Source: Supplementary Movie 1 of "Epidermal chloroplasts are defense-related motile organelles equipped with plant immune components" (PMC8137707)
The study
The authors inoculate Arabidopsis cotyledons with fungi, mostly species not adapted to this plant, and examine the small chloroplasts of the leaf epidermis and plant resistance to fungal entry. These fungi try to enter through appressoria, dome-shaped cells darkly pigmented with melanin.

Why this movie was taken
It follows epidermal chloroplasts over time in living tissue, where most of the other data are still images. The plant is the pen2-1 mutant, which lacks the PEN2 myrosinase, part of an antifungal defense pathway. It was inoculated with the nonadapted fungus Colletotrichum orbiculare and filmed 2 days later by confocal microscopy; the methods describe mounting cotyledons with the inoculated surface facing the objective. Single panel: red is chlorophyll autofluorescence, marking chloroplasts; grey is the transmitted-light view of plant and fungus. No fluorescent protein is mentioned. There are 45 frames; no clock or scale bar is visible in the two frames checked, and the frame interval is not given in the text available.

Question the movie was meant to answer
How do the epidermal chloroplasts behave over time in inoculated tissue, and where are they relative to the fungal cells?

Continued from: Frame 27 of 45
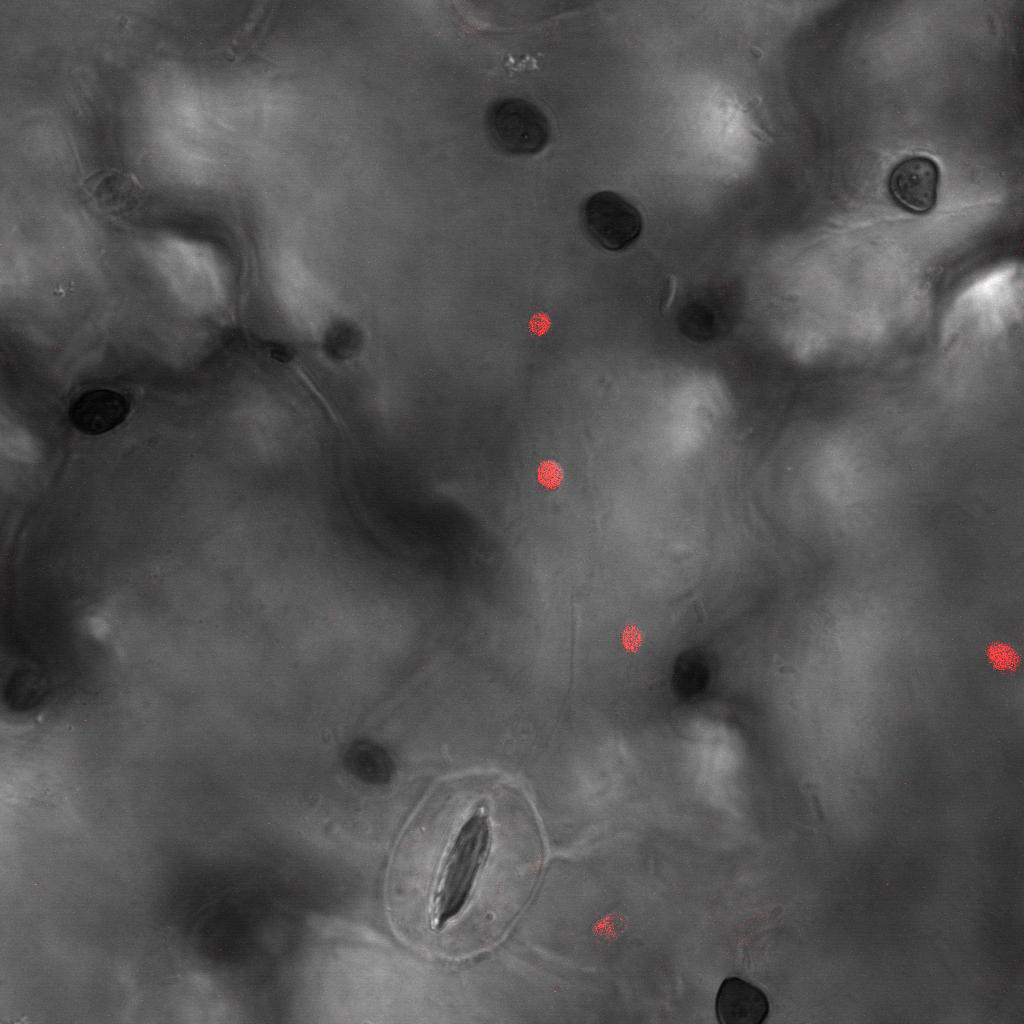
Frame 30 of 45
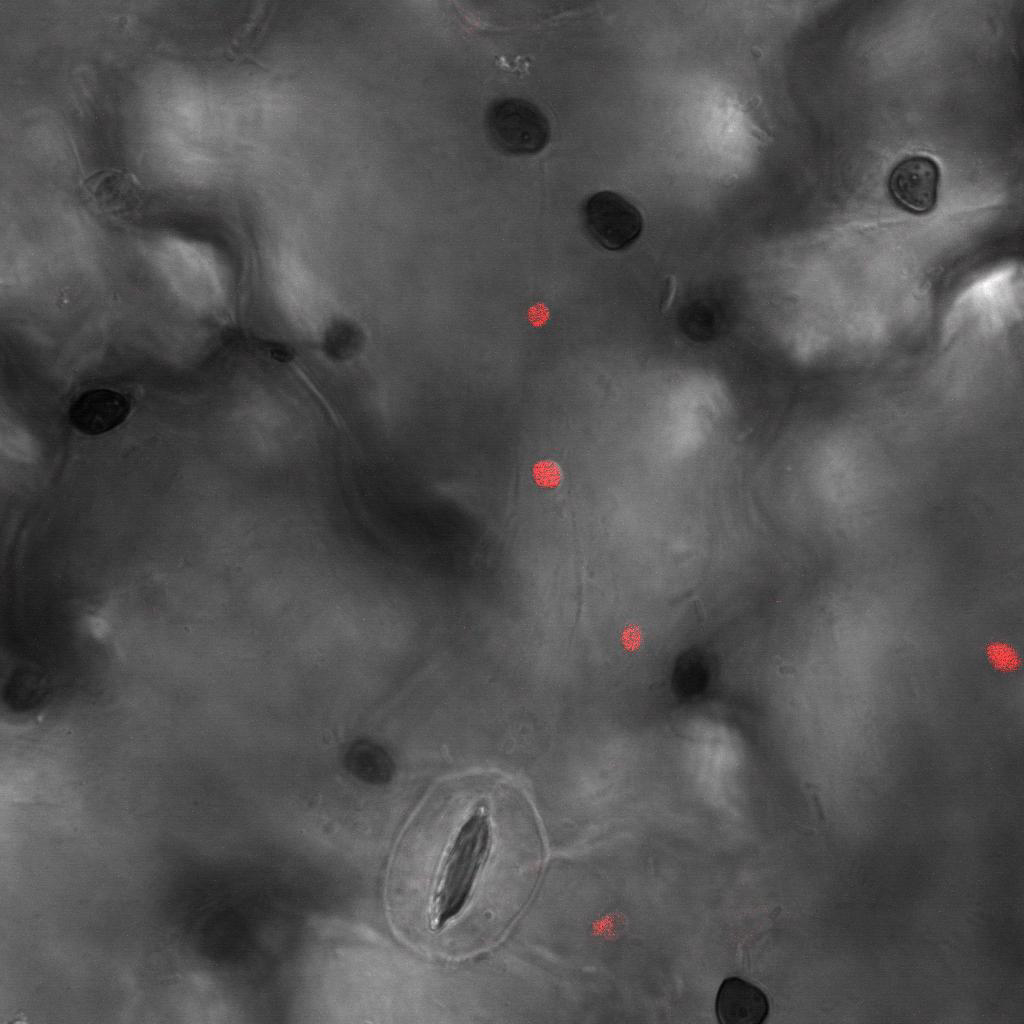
The epidermal cell moves its leading chloroplast forward once more, then parks it. The organelle advances by about two-fifths of its diameter in the first step and holds position for the next two, so the run that followed its reversal has ended. It does not slip back this time, suggesting that it stays held, perhaps by actin or the cortex, or that the local force has simply dropped.

The cytoplasm is not arrested as a whole. A strand running back from the larger chloroplast bows and sharpens while the leader is still, and the larger chloroplast edges sideways by about a tenth of its diameter, possibly tugged by it. A faint line also reappears ahead of the leader, passing between the two appressoria, though focus could contribute. An available track is therefore not enough to keep the chloroplast moving; coupling or motor activity may be limiting. The leader stops just under four diameters short of the nearest appressorium, so recruitment remains unsupported.

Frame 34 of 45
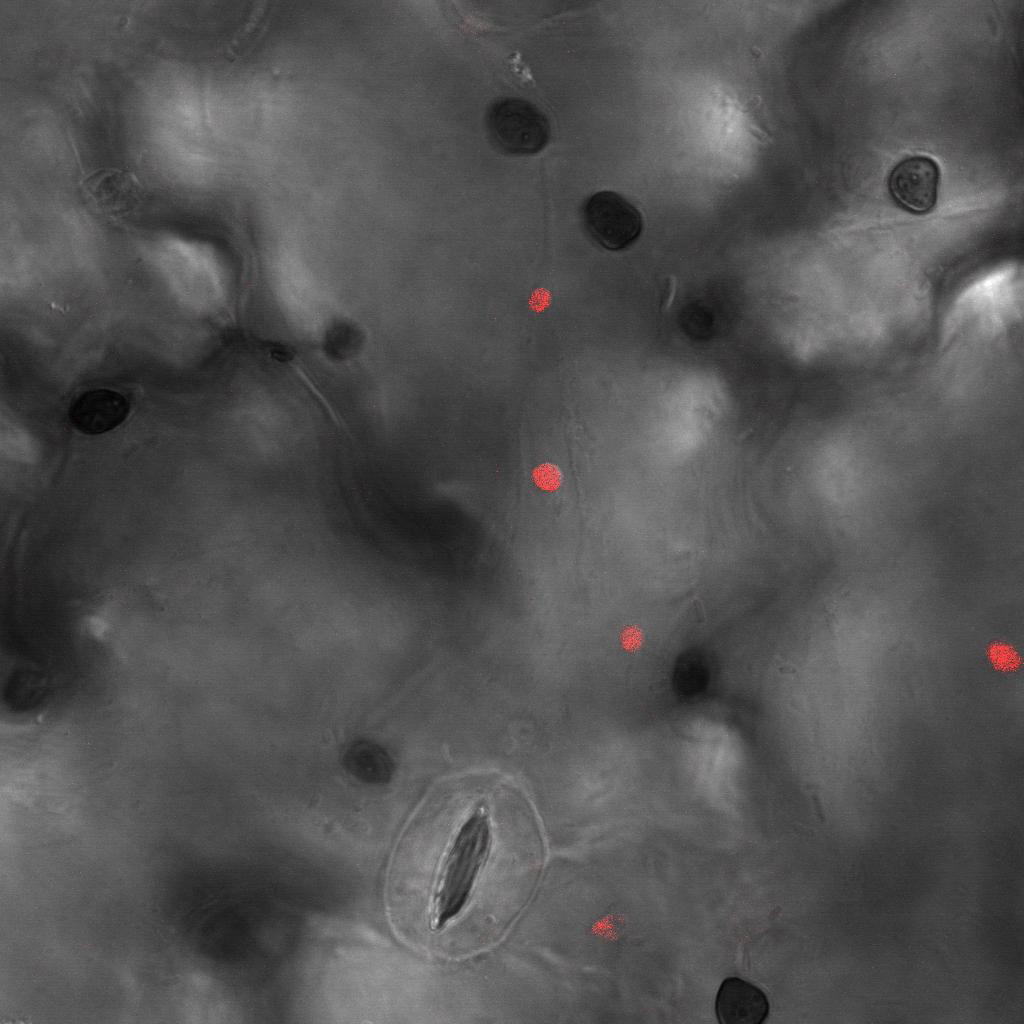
The epidermal cell restarts its parked leader, so the last stop was a pause rather than firm anchorage. The chloroplast makes its largest move first, then slows unevenly and stops advancing, gaining a little under six-tenths of its diameter. As it sets off, the larger chloroplast slips back by about a tenth of its own diameter and stays there. Opposite displacements argue against one current carrying both; coupling to different strands, or elastic recoil, could explain them.

The strand behind the larger chloroplast straightens and sharpens alongside it, and its visible part then shifts forward as the rear fades. The strand is probably sliding or remodelling, though it could be tilting through focus. A line ahead of the leader is also clearer and matches its heading, supporting a continuing track.

The third chloroplast stays put and the appressoria look unchanged. The leader is now about three diameters from the nearest appressorium, but its track still points between two of them, so passage remains as plausible as recruitment.

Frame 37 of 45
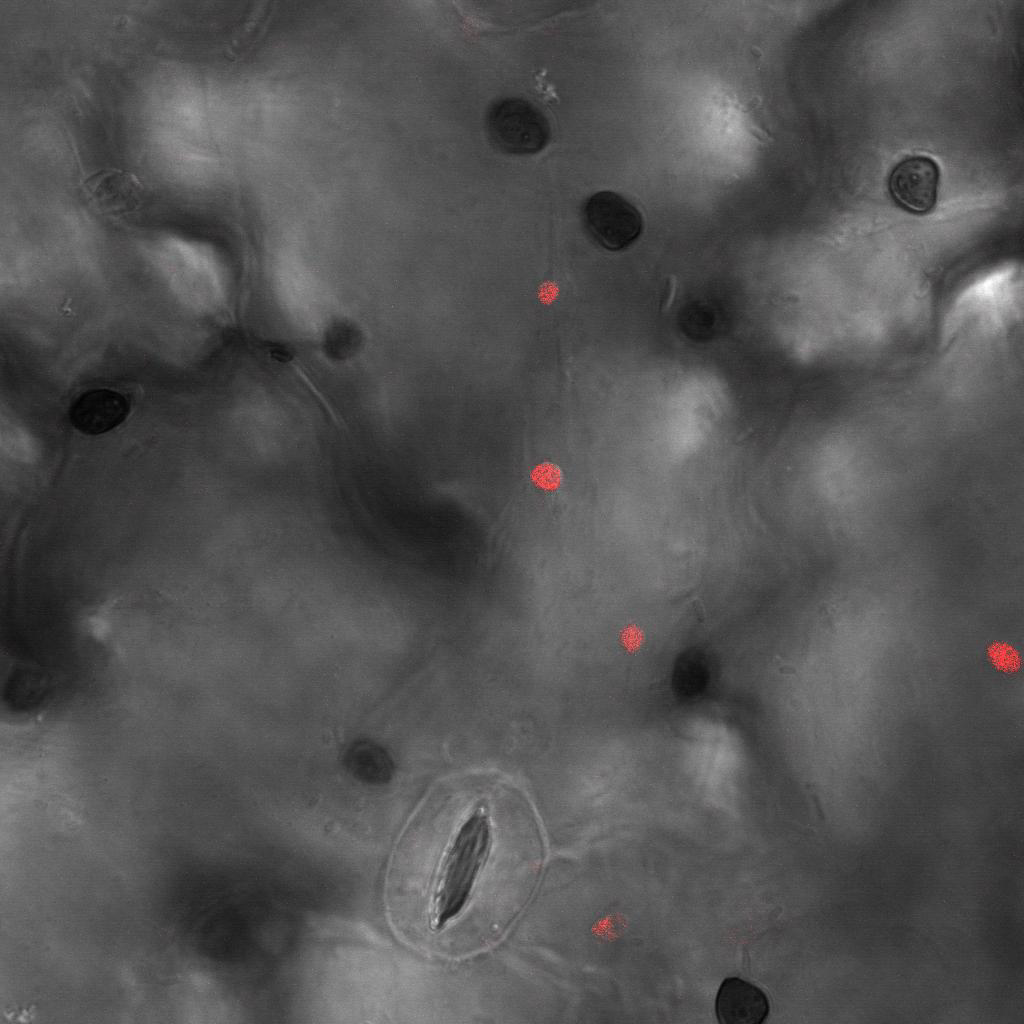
The epidermal cell first draws its leading chloroplast sideways, then sends it forward again. For two steps the organelle makes little headway but drifts laterally, as the strand ahead shifts slightly the same way; only in the last step does it advance, by about a quarter of its diameter. Its chlorophyll signal meanwhile falls by about a quarter, while its neighbours stay bright, so it is probably also starting to leave the optical section. The strand itself is probably swinging and carrying the chloroplast across and in depth, with transport along it resuming afterward. Fine parallel lines now meet the leader from ahead, and a strand is visible behind it, running back past the larger chloroplast, which stays put. This strengthens the case for one continuous track.

A granular clump beyond the far appressorium slides steadily past it, sideways and slightly toward the leader. If it is cytoplasmic, the cell is moving material along different paths at once, but it could be debris on the surface.

The leader is now just under three diameters from the nearest appressorium, partly through that sideways drift. Its track still passes between the two appressoria, so recruitment is not shown.

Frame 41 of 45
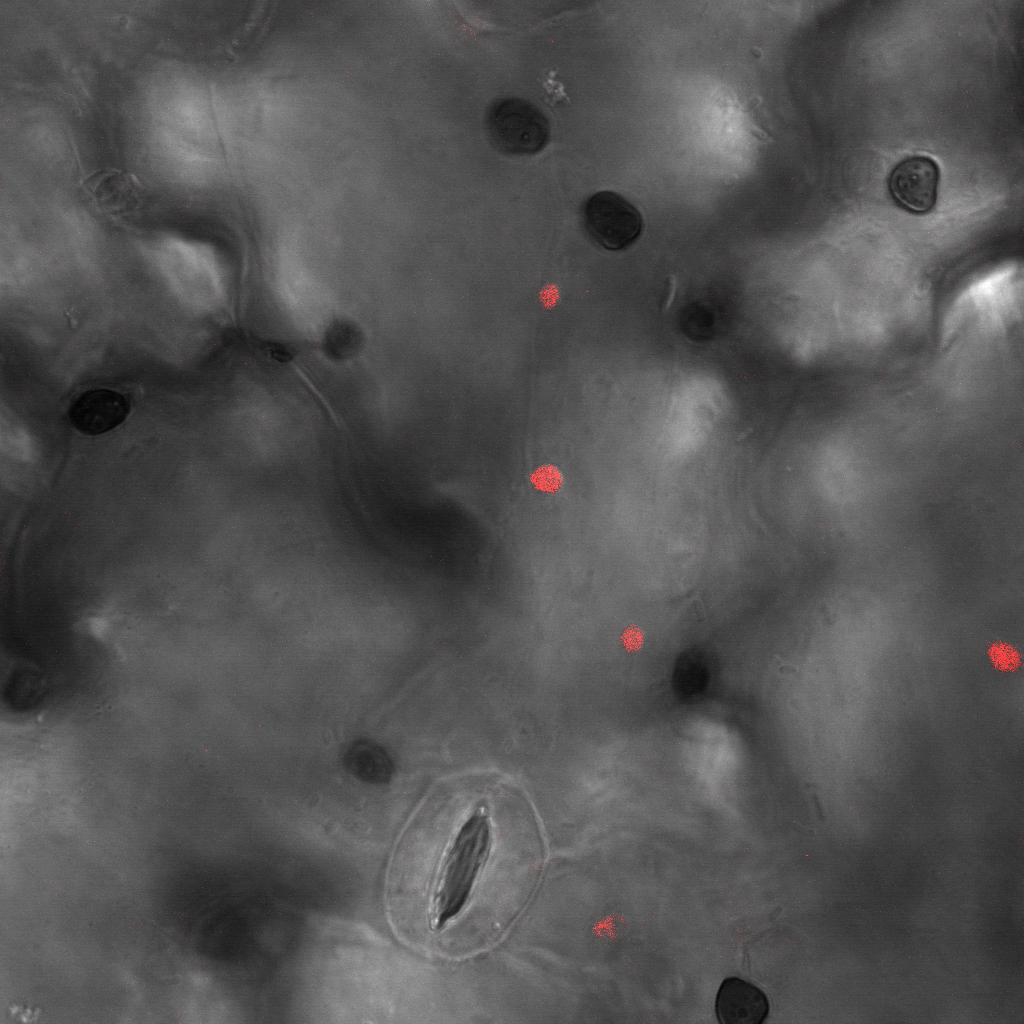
The epidermal cell now moves its leading chloroplast mainly in depth. Its chlorophyll signal keeps fading for three steps, to about a quarter of its level at the start of this interval, then returns at once, while the larger chloroplast and the third stay bright. Bleaching or a focus shift of the whole field is therefore unlikely; the leader probably left the thin optical section and came back. As it fades it edges forward and sideways by about a quarter of its diameter, then drops back as it returns, ending slightly behind its start. Part of that shift could come from sectioning a different part of the organelle.

The strand ahead goes from upright to slanted, and the lines between leader and larger chloroplast now run along the opposite flank of the latter. The strand has probably swung and bowed through the vacuole, carrying its cargo with it, which favors attachment over free drift.

The leader remains about three diameters from the nearest, unchanged appressorium. This excursion and return give no support for recruitment.

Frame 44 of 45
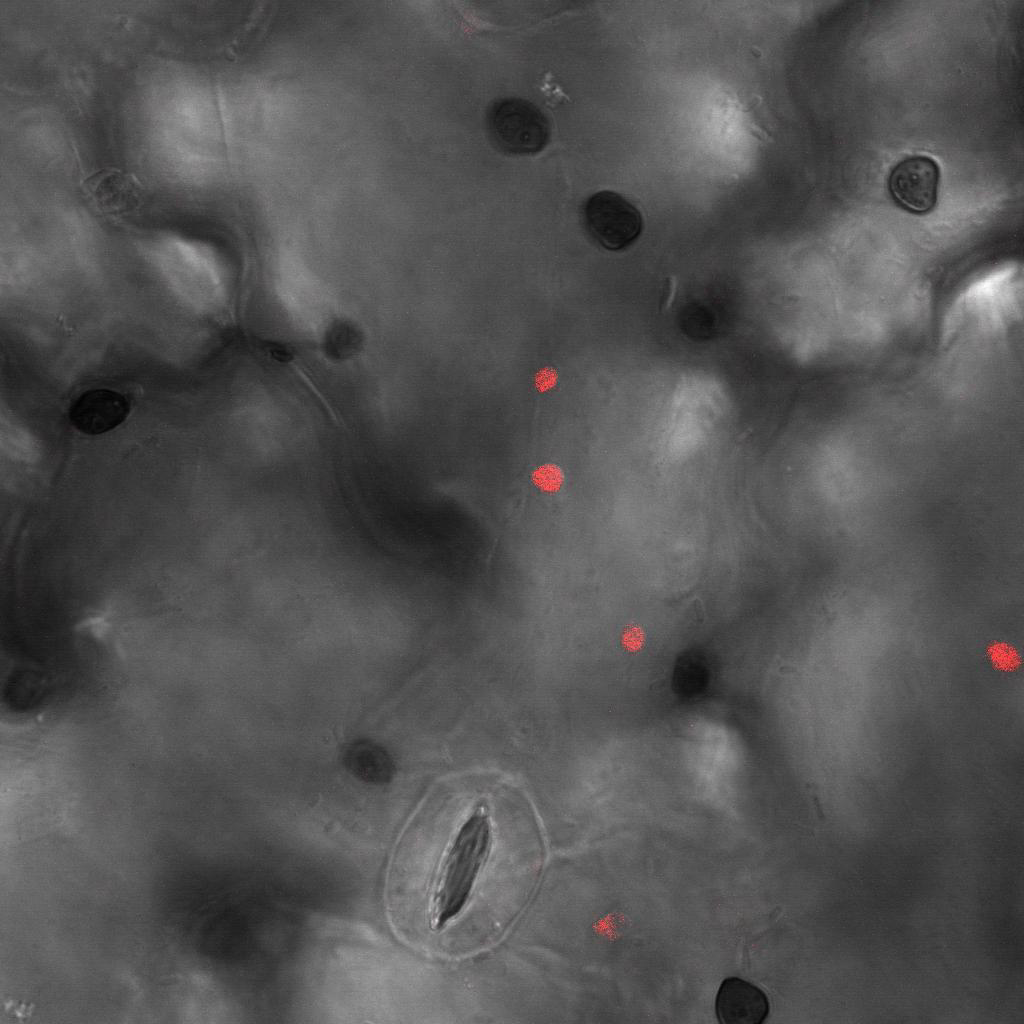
The epidermal cell now sends its leading chloroplast rapidly back along its route, away from the nearest appressoria and toward its former partner. It retreats a little over three diameters in three steps, the second the longest and the last the shortest, and its peak step is about three times any earlier one. Its chlorophyll signal also recovers fully, so it has returned to the optical section. The slight drop back as it came into focus was therefore probably the start of this reversal.

A simple elastic recoil should be fastest at release, so the faster middle step favors active transport on oppositely oriented actin, or a reversed stream. A tether between the chloroplasts could also contribute; a thin stromal extension would lack chlorophyll and go unseen here. The larger chloroplast hardly moves, though, so it would have to be firmly anchored. The line ahead of the leader fades, while strands alongside and behind the larger chloroplast sharpen, suggesting the track is being remodelled or tilting through focus.

The leader is now about five and a half diameters from the edge of the nearest appressorium. Much of its earlier approach is undone, while the appressoria look unchanged, so this track is used both ways and stable recruitment of this chloroplast is not supported.

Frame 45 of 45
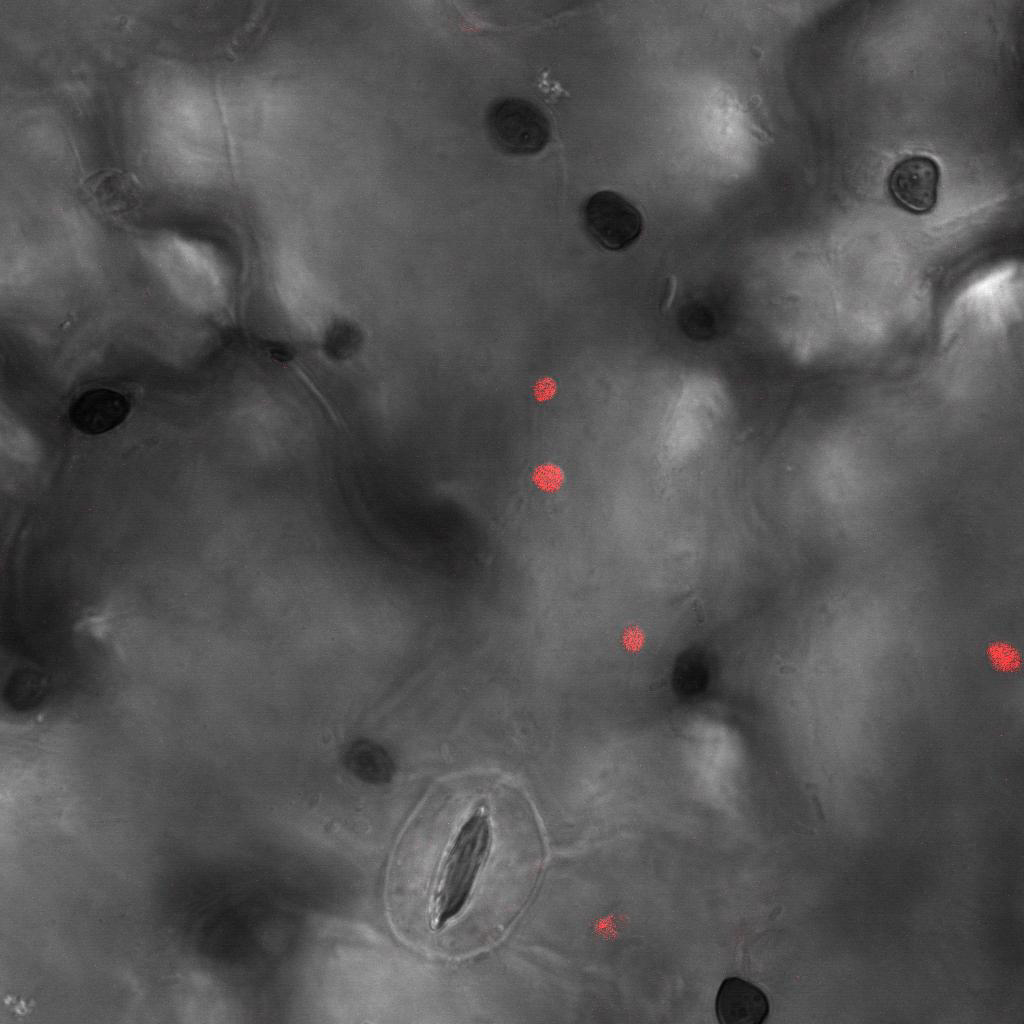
The epidermal cell is still drawing its leading chloroplast back toward the former partner, but the fast retreat is dying away. The leader moves about two-fifths of its diameter in this step, while the larger and third chloroplasts stay put. Actin motors letting go, a weakening stream or a relaxing tether could each explain the slowing. The leader remains well separated from its partner, so the pair has not rejoined.

The strand behind the larger chloroplast fades, while a line beside the two far appressoria sharpens again. The cytoplasm is probably still remodelling, although focus could contribute.

The leader ends just under six diameters from the edge of the nearest appressorium, and the appressoria look unchanged. Over the whole movie, this chloroplast moved individually, in stops, starts and reversals, while its neighbours were largely held. In this response most surface chloroplasts are known to be scattered rather than attached to the pathogen interface (PMC8999904), and this one fits: the cell keeps it near the surface and mobile without docking it at an appressorium. The rise to the surface was over before filming, and without an uninoculated comparison the movie cannot tell whether infection also changes movement within that layer.

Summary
Epidermal cells position organelles in thin cytoplasm around a large vacuole. In unchallenged Arabidopsis, pavement-cell chloroplasts lie at the bottom and side walls; fungal entry attempts bring some to the surface, the epidermal chloroplast response, and C. orbiculare triggers it in pen2 (PMC8999904). Here the shallow section shows such chloroplasts already high in the cell. Actin and motors are unlabelled. No frame interval is given, so times are frame numbers.

At frame 1, a small and a larger chloroplast touch. By frame 5 the small one has pulled away, and through frame 21 the cell carries it along a nearly straight route at varying speed, past faint lines that are probably cytoplasmic strands. It slips back and resumes by frame 27, pauses by frame 30, and gets within about three diameters of an appressorium's edge by frames 34–37. It fades from about frame 35, leaves most of the optical section by frame 40 and is back at frame 41. It then retreats a little over three diameters to frame 44 and slows at frame 45, still separate from its partner.

The larger chloroplast only edges about, and the third stays nearly fixed. Strands remodel throughout, though focus contributes. The appressoria look unchanged, and no invasive hypha is evident, as expected for a fungus that cannot invade pen2 alone (PMC8999904).

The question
The movie answers this partly. It clearly shows that an epidermal chloroplast near the surface can move individually, with pauses and reversals, while others stay nearly fixed (frames 1, 12, 27, 37, 44 and 45). It also shows that the in-focus chloroplasts share the surface region with the appressoria but do not touch them. The mobile one comes within about three diameters of an edge at frame 37 (slightly closer at frame 40), then ends just under six away. The third stays just under two diameters from another appressorium throughout, so it could have settled there earlier.

This fits other work, in which most surface chloroplasts in this response were scattered and not associated with the pathogen interface (PMC8999904). Lasting attraction of the mobile one is not supported. The rise to the surface is not filmed: filming starts at two days, in one thin section, with no uninoculated time-lapse. In the study's image stacks with a GSH1 marker, pavement-cell chloroplasts of mock-treated tissue lie deep, while several lie at the surface after C. fioriniae inoculation, which supports the surface reading.

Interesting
First, the small chloroplast runs both ways along nearly one line (frames 12–27 and 41–45). This could mean oppositely oriented actin filaments or reversing flow. I am confident of the reversal, but not of its cause. In N. benthamiana epidermis, an actin drug halts chloroplast movement (PMC5815851). Label actin and small organelles together, then apply latrunculin or use myosin mutants.

Second, the smaller chloroplast travels while its larger former partner barely moves. Size, drag or anchorage could set mobility; with one pair, this is a weak inference. Track many chloroplasts by size, and compare plants with altered CHUP1: without it they stay at the surface even without fungus, and with too much they rarely appear there (PMC8999904). Whether it also governs travel along the surface is open.

Third, the small chloroplast fades and returns as nearby strands shift (frames 35–41), then retreats toward its partner. A swinging strand could carry it in depth, and a stromal tether could help pull it back. The depth excursion is likely; the tether is speculative here, although a companion movie of another inoculated cell shows a chloroplast with a stromal extension that lacks chlorophyll. Fast z-stacks with stromal and tonoplast markers would test both.

